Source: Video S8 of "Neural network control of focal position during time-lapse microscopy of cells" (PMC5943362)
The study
The authors train a convolutional neural network on z-stacks of yeast to estimate, from a single bright-field image, how far the image is from the focal plane, and connect it to the microscope's focus control.

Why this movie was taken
It is the live test of the network over a 24 h experiment. Budding yeast (GFP collection strain, STE20 fusion; no fluorescence shown) are in a growth chamber about 6 µm tall, supplied with fresh medium and not fixed to the coverslip. The chamber has 10 µm pillars on a 50 µm grid (the large, regularly spaced circles). Single bright-field view, 40X oil objective. Nominally 30 °C, but the chamber temperature was deliberately allowed to vary by 3 °C to make the stage expand. Printed text gives time (h:min:s), stage position and focal position (µm). The software adjusts the objective from the network's estimate. The frame is about 125 µm wide if uncropped; no scale bar. The frame interval is not stated; the file repeats frames.

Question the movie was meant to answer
How do the sharpness of the image, the printed positions and the contents of the field behave over the experiment under network control?

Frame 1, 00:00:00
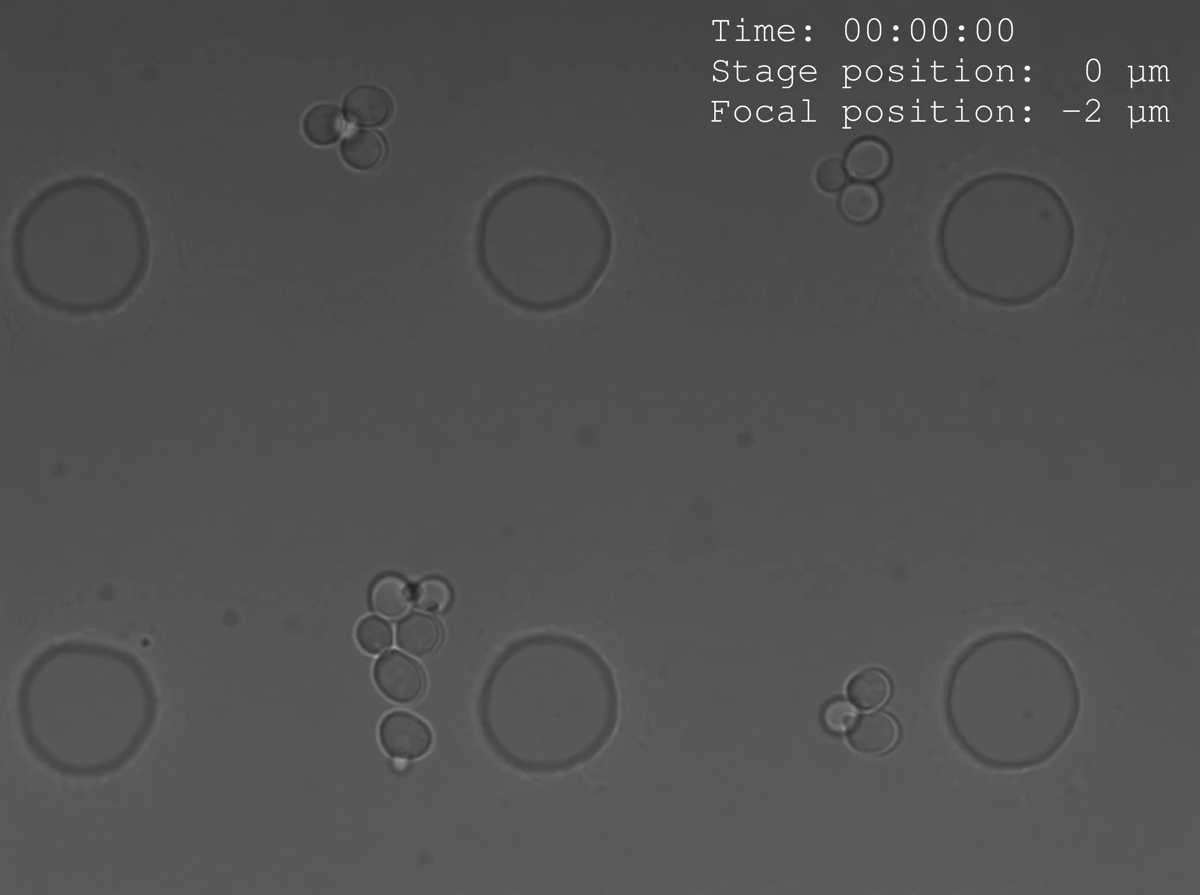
Budding yeast are starting a 24 h experiment as a few small, separate colonies with open space around them. Each mother grows a bud from one site on its cortex, where polarized secretion delivers new wall and membrane; after division, daughters often stay next to the mother, so clusters are probably families. Three groups have three cells each, and a chain beside a lower pillar has six, its end cell carrying a small projection that is probably a young bud. This suggests the cells are cycling, though one frame cannot prove it. Ste20, the tagged kinase, acts downstream of Cdc42 in polarity, but its fluorescence is not shown.

Cells roughly 5 µm across nearly fill the 6 µm chamber, which should favour a monolayer, but smaller cells and buds can sit at different heights. Bright-field contrast comes from refraction, and it already differs between neighbours: some interiors look bright and others dark, consistent with unequal heights or sizes.

The experiment asks whether the network can hold focus as temperature swings move the stage and, presumably, proliferation fills the field with loose cells. At time zero, outlines are clear, stage position reads 0 µm and focal position −2 µm; these are the baseline, before any correction can be judged.

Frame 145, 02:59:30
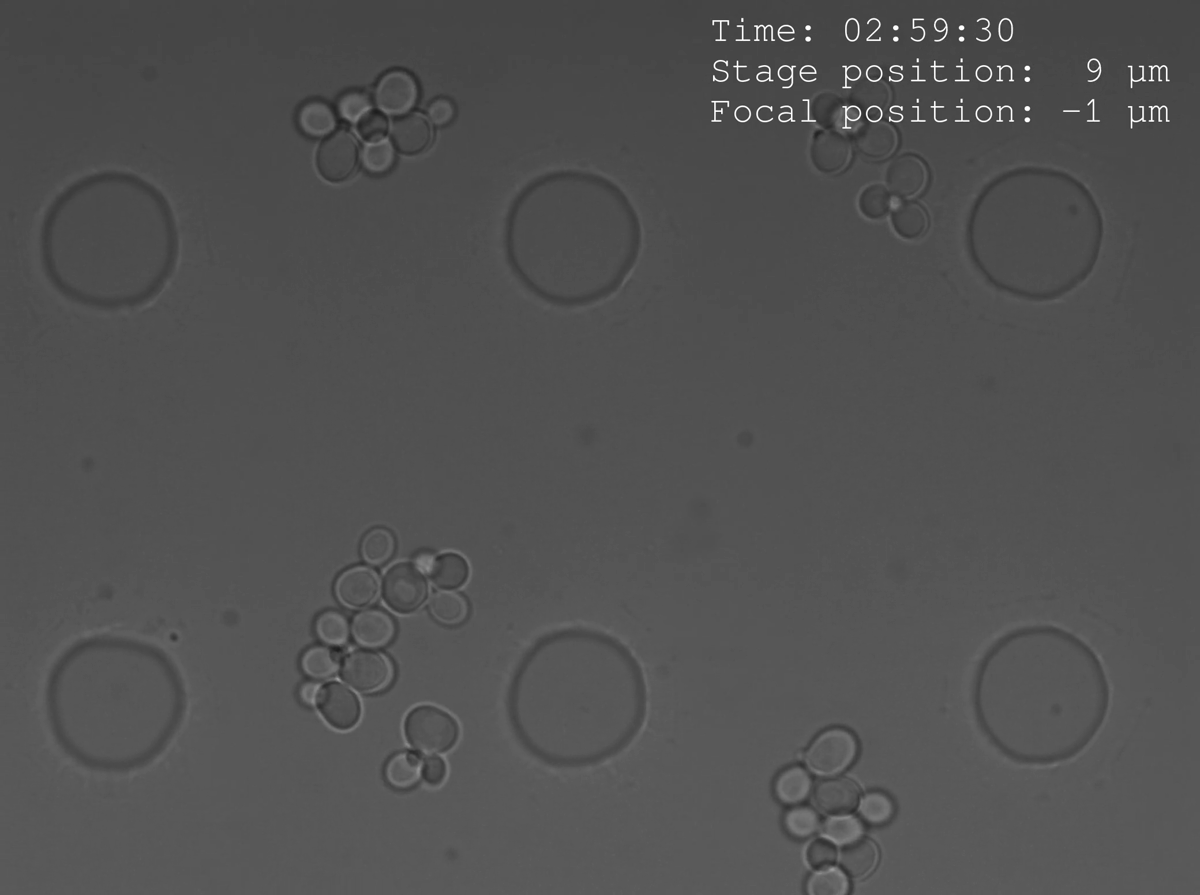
The yeast are proliferating, which confirms that they were cycling at the start. The upper colony beside the pillars has gone from three cells to eight, counting buds, and the chain from six to about fifteen: one to one and a half doublings in 3 h. The chain's end cell settles the earlier doubt. Its projection swelled into a daughter-sized bud within an hour, a second bud emerged near the same site by about 1:17, and a third by about 2:30. The first daughter stays beside her mother until 1:52 and is gone by 1:59, probably carried off in the medium.

Growth and weak adhesion let families rearrange: the end cell's group has separated from the chain, and the lower-right family has slid about 13 µm relative to its pillar.

Stage position rose steeply to 24 µm by about 0:25, fell back to 15 µm within ten minutes and then eased to 8–14 µm. Focal position read −1 to −2 µm during the rise and −1 to 1 µm afterwards, so the correction trailed a fast drift by a micrometre or two. Outlines remained readable. Pillars shifted sideways about 3 µm, almost all during that rise, consistent with thermal drift.

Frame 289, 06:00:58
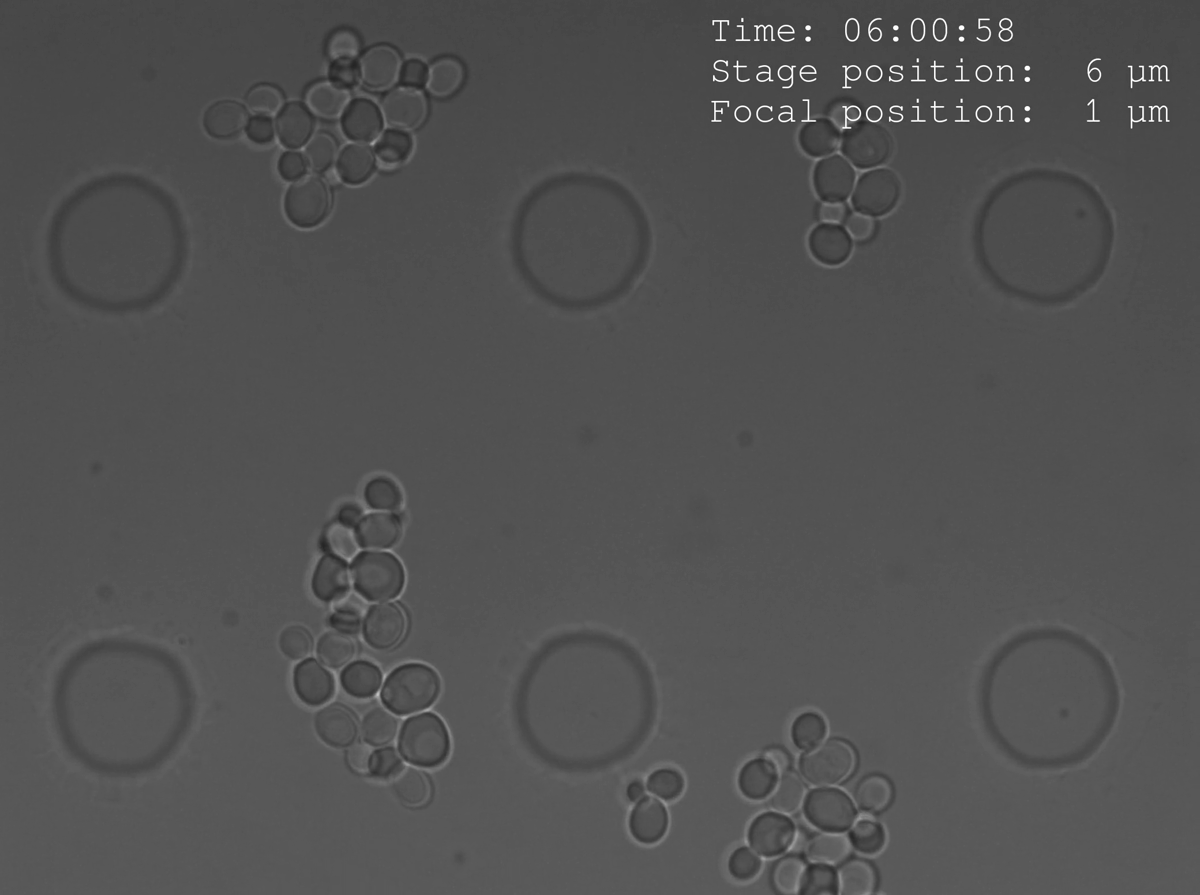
The yeast keep dividing, but local crowding now depends on loss as well as growth. The upper colony grew from eight cells to about seventeen, counting buds, roughly one doubling in 3 h. The chain and its end group rose only from about fifteen to twenty. Their rejoining by 3.5 h shows that the separation I described was reversible. Three cells hang loose off the chain's far end by 4:45, swing back into contact at 5:35 and are gone by 5:45. A few flank cells follow by 5:50.

A budded cell beside the large end cell detaches between 5:28 and 5:30. In the same step a pair of matching sizes, with a fresh bud at its neck, appears below the central lower pillar. This trio between the lower colonies is therefore probably the chain's own offspring, carried about 20 µm by medium flow and still cycling. A second budded pair lodges beside it at 5:40 and is swept away by 5:50.

Stage position climbed gradually to 23 µm by 5 h, fell to 7 µm mostly between 5:08 and 5:28, and ended at 6 µm. Focal position stayed between −2 and 1 µm, reading 1 µm early in the fall. This fits thermal drift corrected with a short lag. Cell outlines remain distinct; the slightly softer pillar rims and many darker interiors probably reflect a small focal offset, not physiology.

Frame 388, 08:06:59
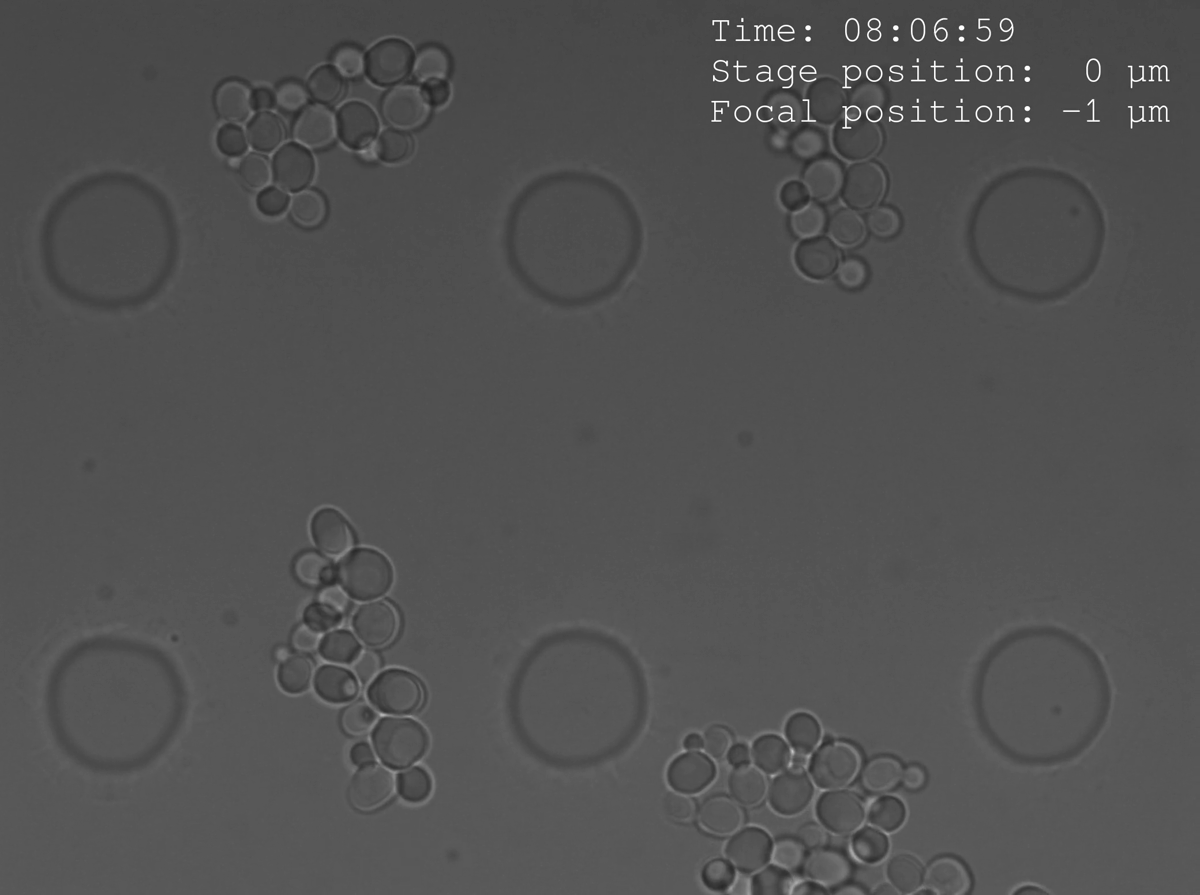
Budding continues in every family, but which colonies grow now depends largely on which cells stay attached. The chain sheds most: cells along its flank go between 6:21 and 6:31, and several at its far end by 7:03. The remaining fourteen or fifteen have rebuilt to about nineteen, counting buds, leaving almost no net change. The upper colony gains only one or two because three cells at its lower tip leave together between 7:20 and 7:30 and another at its outer edge by 7:40, probably pulled off by flow.

The lower-right family instead captures the nearby trio by 6:21 and expands from about fourteen to nearly thirty visible cells. If the trio came from the chain, this colony now mixes two families. A budded pair lodges beside the lower-right pillar by 6:46, shows another bud by 7:22 and is gone by 7:26, another likely visitor.

Stage position eases from 8 to 5 µm by 6:45 and then drops from 5 to 0 µm between 7:42 and 8:03. During that drop focal position reads 0 to 1 µm and two large chain cells keep heavy dark rims; by 8:07, at −1 µm, the rims are gone, supporting an optical cause.

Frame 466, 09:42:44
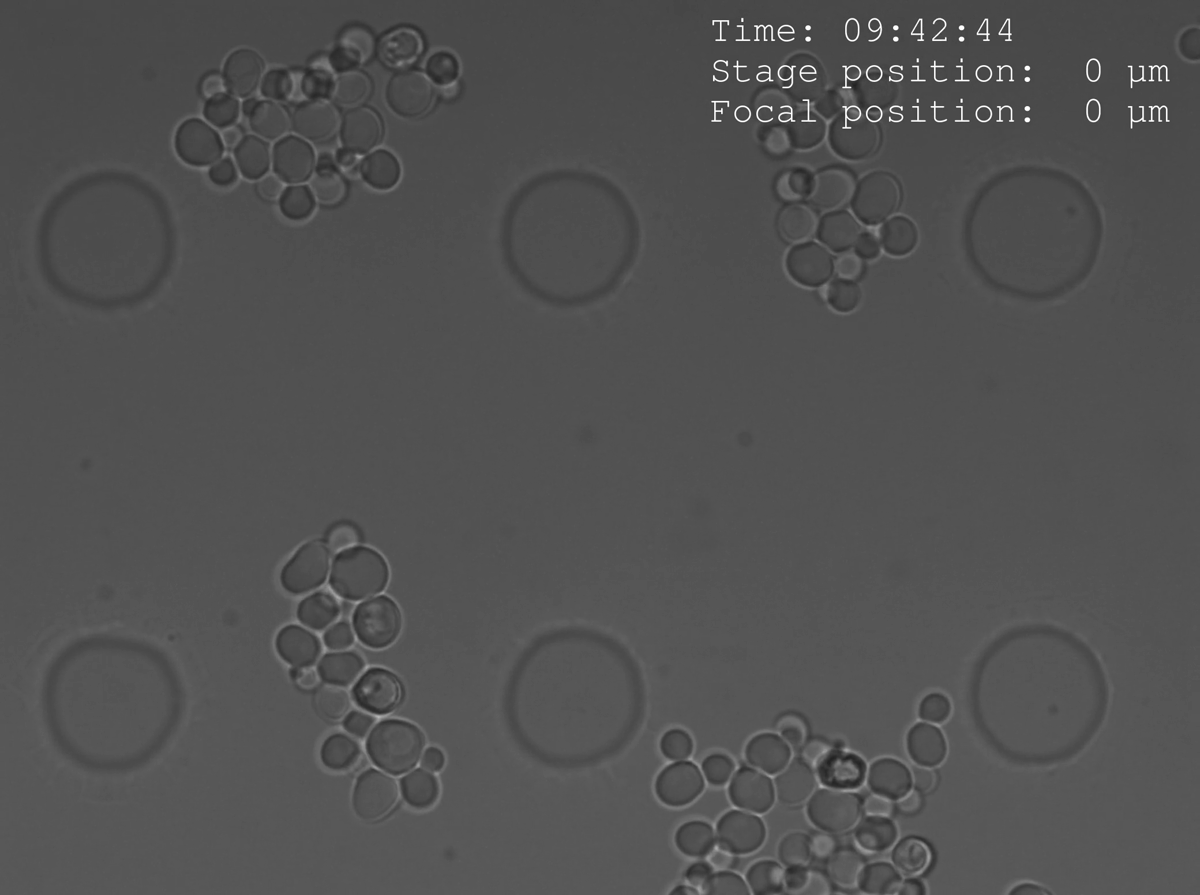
Some individual cells are now changing internally, and some may be dying. In the lower-right colony a large cell turns granular by 8:37, steadily darkens into a rough, opaque body and contracts from about 6 to 5 µm between 9:12 and 9:29. A chain cell acquires sharp inclusions and looks slightly shrunken by 8:54, a large upper-colony cell becomes coarsely textured, and a second lower-right cell follows by about 9:12. These textures persist at focal positions from −1 to +1 µm, unlike the dark rims during the earlier drift, so they are probably physiological. Cytoplasmic condensation with vacuole collapse is likely; vacuole remodelling under stress is an alternative. Age or light damage might contribute, but without a viability dye death is unproven.

Neighbours keep budding, which argues against general starvation. The upper colony grows from about eighteen to twenty-five, counting buds, although two of these are a large budded cell that appears against its flank in a single step at about 9:20, evidently an arrival rather than growth. The chain slips to about seventeen as its flank rearranges, though its large end cell grows a new bud from about 9:10.

Stage position holds at 0–1 µm, so focus control meets little drift here.

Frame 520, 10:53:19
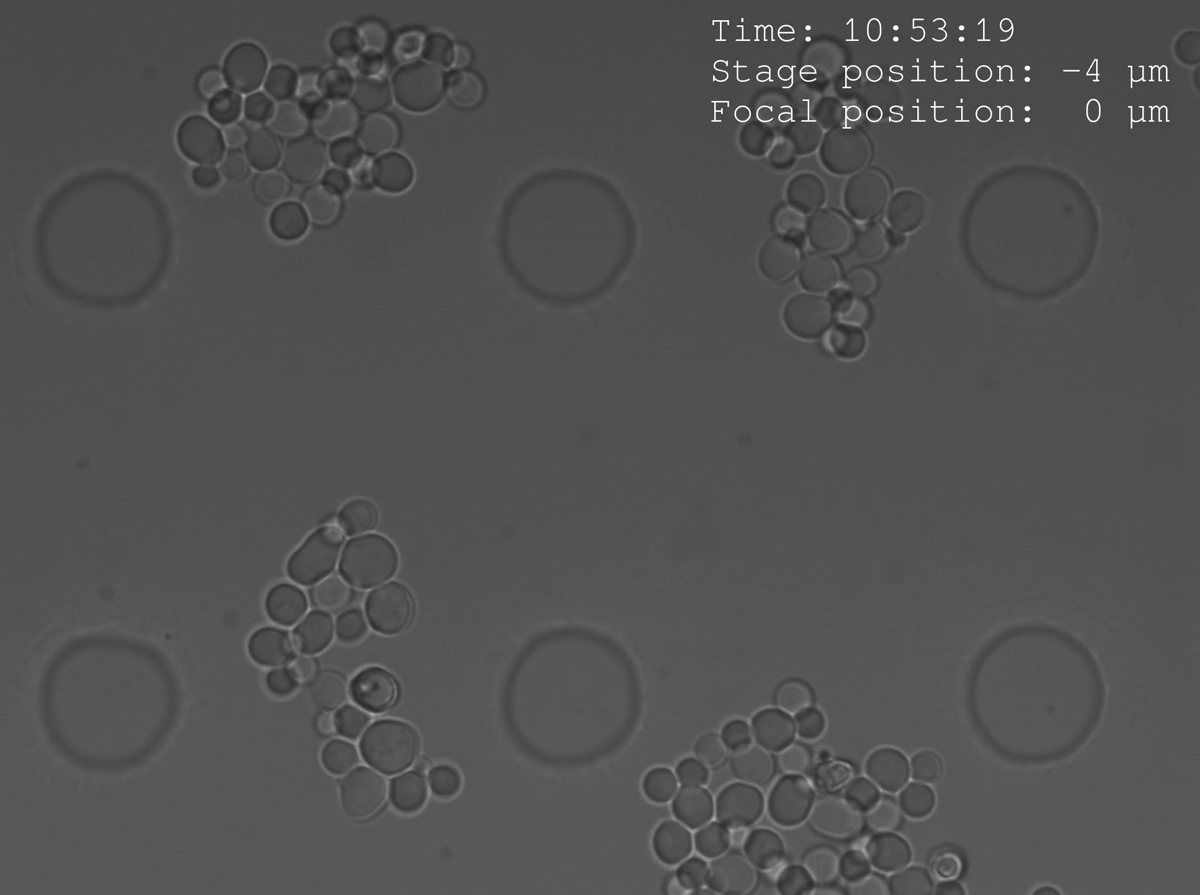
Three of the cells with altered interiors are now shrinking, which strengthens the case that they are dying. The opaque lower-right cell abruptly loses its darkness between 10:25 and 10:33 and is left pale and crumpled, roughly a quarter narrower than when it first turned granular. The second lower-right cell contracts to a small body with a bright interior at about the same time, and the textured upper-colony cell does so by 10:30. In other yeast cultures, cells lose about a quarter of their area as they become permeable to propidium iodide (PMC8689514). Loss of turgor and leakage of cytoplasm through a failing membrane is therefore a likely cause, though unproven here without a dye. The chain cell with inclusions hardly changes and shows no bud. Another chain cell loses its ring-like internal structure and looks smooth, so texture alone can be reversible, probably vacuole remodelling.

Neighbours keep budding: the upper colony reaches about thirty cells, and the chain recovers to about twenty-one, although rearrangement opens a gap in its middle. A budded pair on the lower-right colony's outer flank is lost at the start of this interval.

Stage position falls to −4 µm, below its starting value, while focal position stays almost entirely at −1 to 0 µm and outlines stay readable, consistent with compensated drift.

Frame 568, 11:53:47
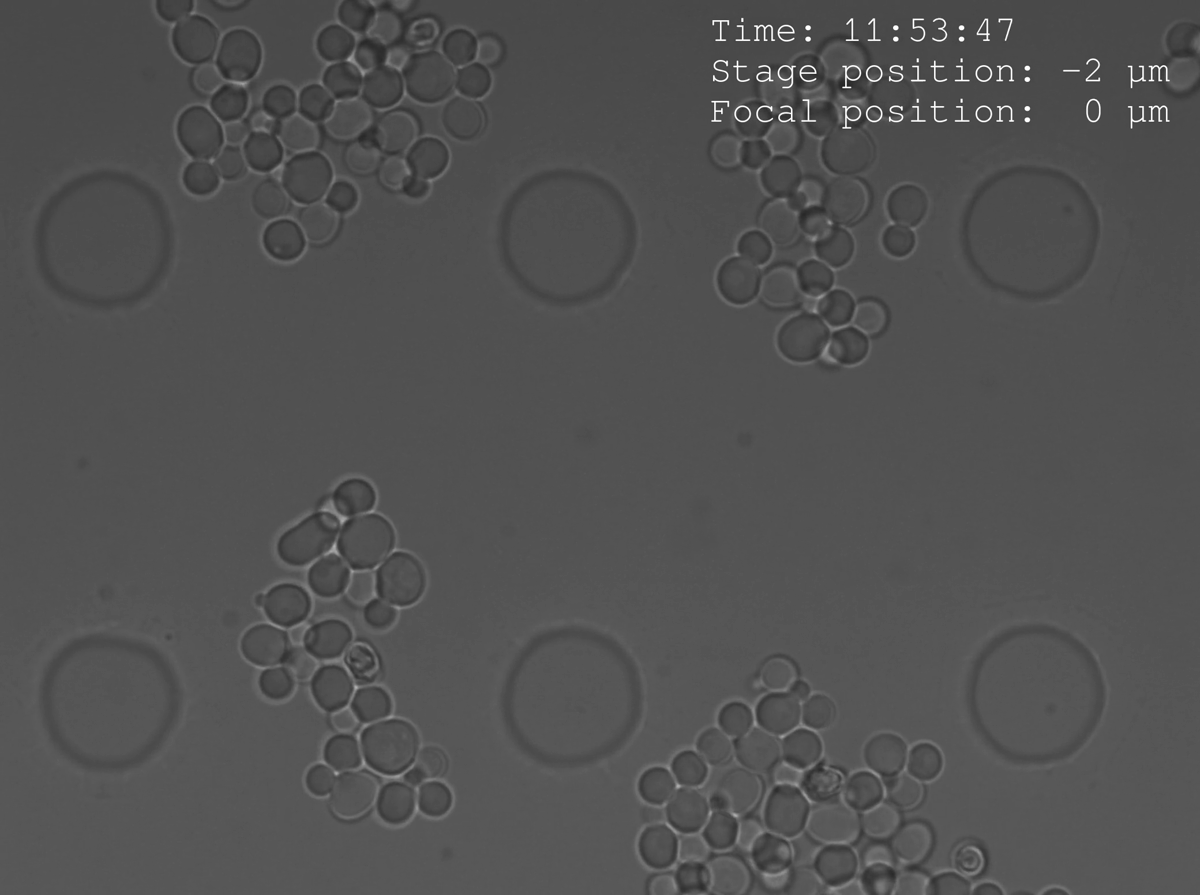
The chain cell with inclusions now follows the other altered cells and collapses. Its sharpest shrinkage comes between 10:53 and 11:03, and by 11:53 it is roughly 30% narrower, with a crumpled interior and no bud. An early volume drop followed by slow wasting fits turgor loss through a failing membrane, though death is still unproven without a dye. The three earlier shrunken cells stay in place, probably held by their neighbours.

Living cells keep dividing around it. The chain closes its gap and grows from about twenty-one to twenty-six cells, counting buds. The pale end cell starts a bud by about 11:13, which reaches about 3 µm by 11:53. A faint flank cell visible at 11:33 is gone by 11:43, probably detached. In the upper-right colony, a mother and her enlarging bud separate together, while the upper-left colony loosens and extends beyond the field.

Stage position rises only from −4 to −2 µm. At focal position −1 µm some chain cells fade, then recover, so that paleness is optical.

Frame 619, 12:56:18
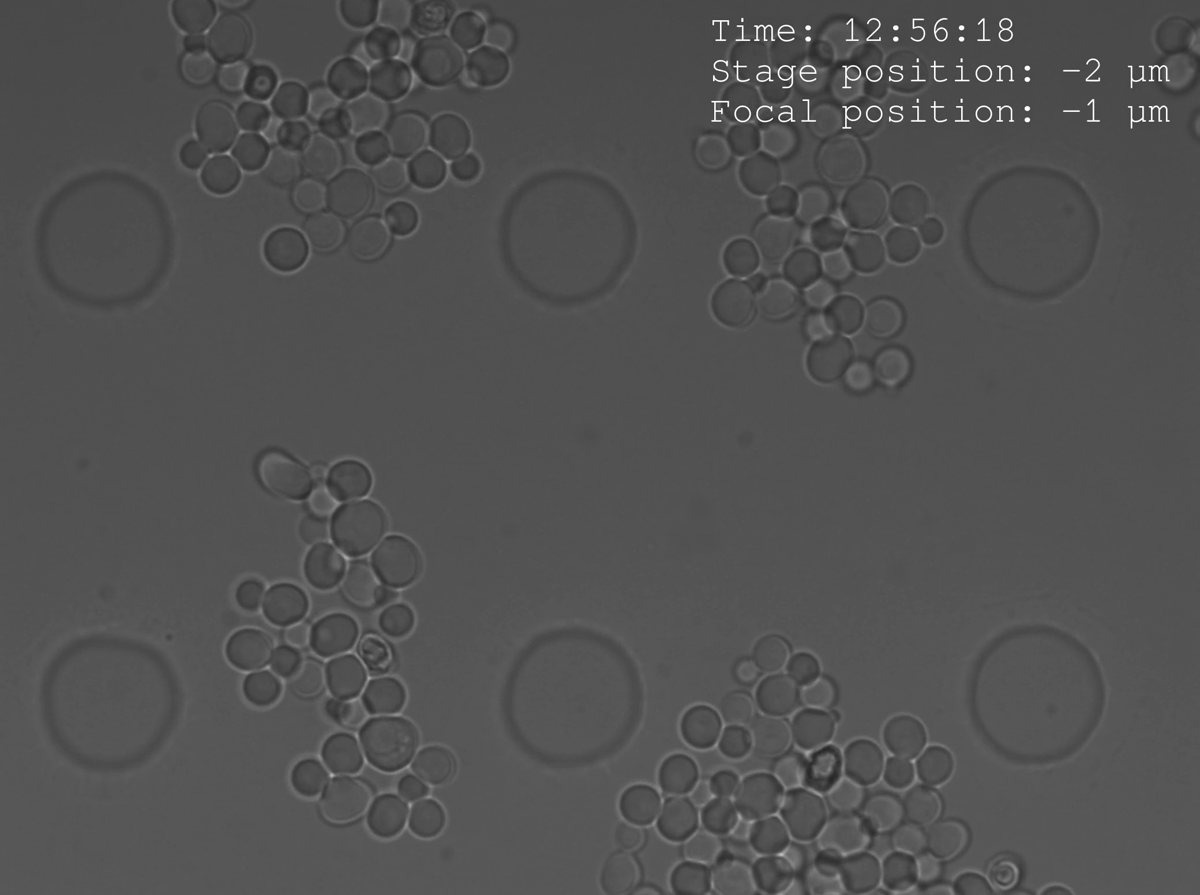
Budding and weak adhesion now reshape the colonies more than loss does. The chain grows from about twenty-six to thirty cells, counting buds; one flank bud widens from about 1 to 3 µm over the hour. At the chain's upper end, an elongated cell swings outward between 12:03 and 12:13 but stays attached at one end, suggesting that flow or growing neighbours turned it about a persistent contact. The mother-daughter pair that left the upper-right colony is back in contact with it and has a third small cell, so that separation was temporary. A pale flank cell of the upper-left colony drifts outward and disappears by 12:34, probably detached.

The collapsed lower-right cell abruptly darkens again between 12:13 and 12:24 and stays dark at both 0 and −1 µm. It may have been tipped or squeezed by neighbours, so its earlier paleness need not mean lost contents. A small upper-left cell shows a dark rim and bright core by about 12:13, as it did intermittently in the previous hour; it may be failing, or overlapping a neighbour in height.

Stage position holds between −3 and −1 µm, giving focus control little drift to correct.

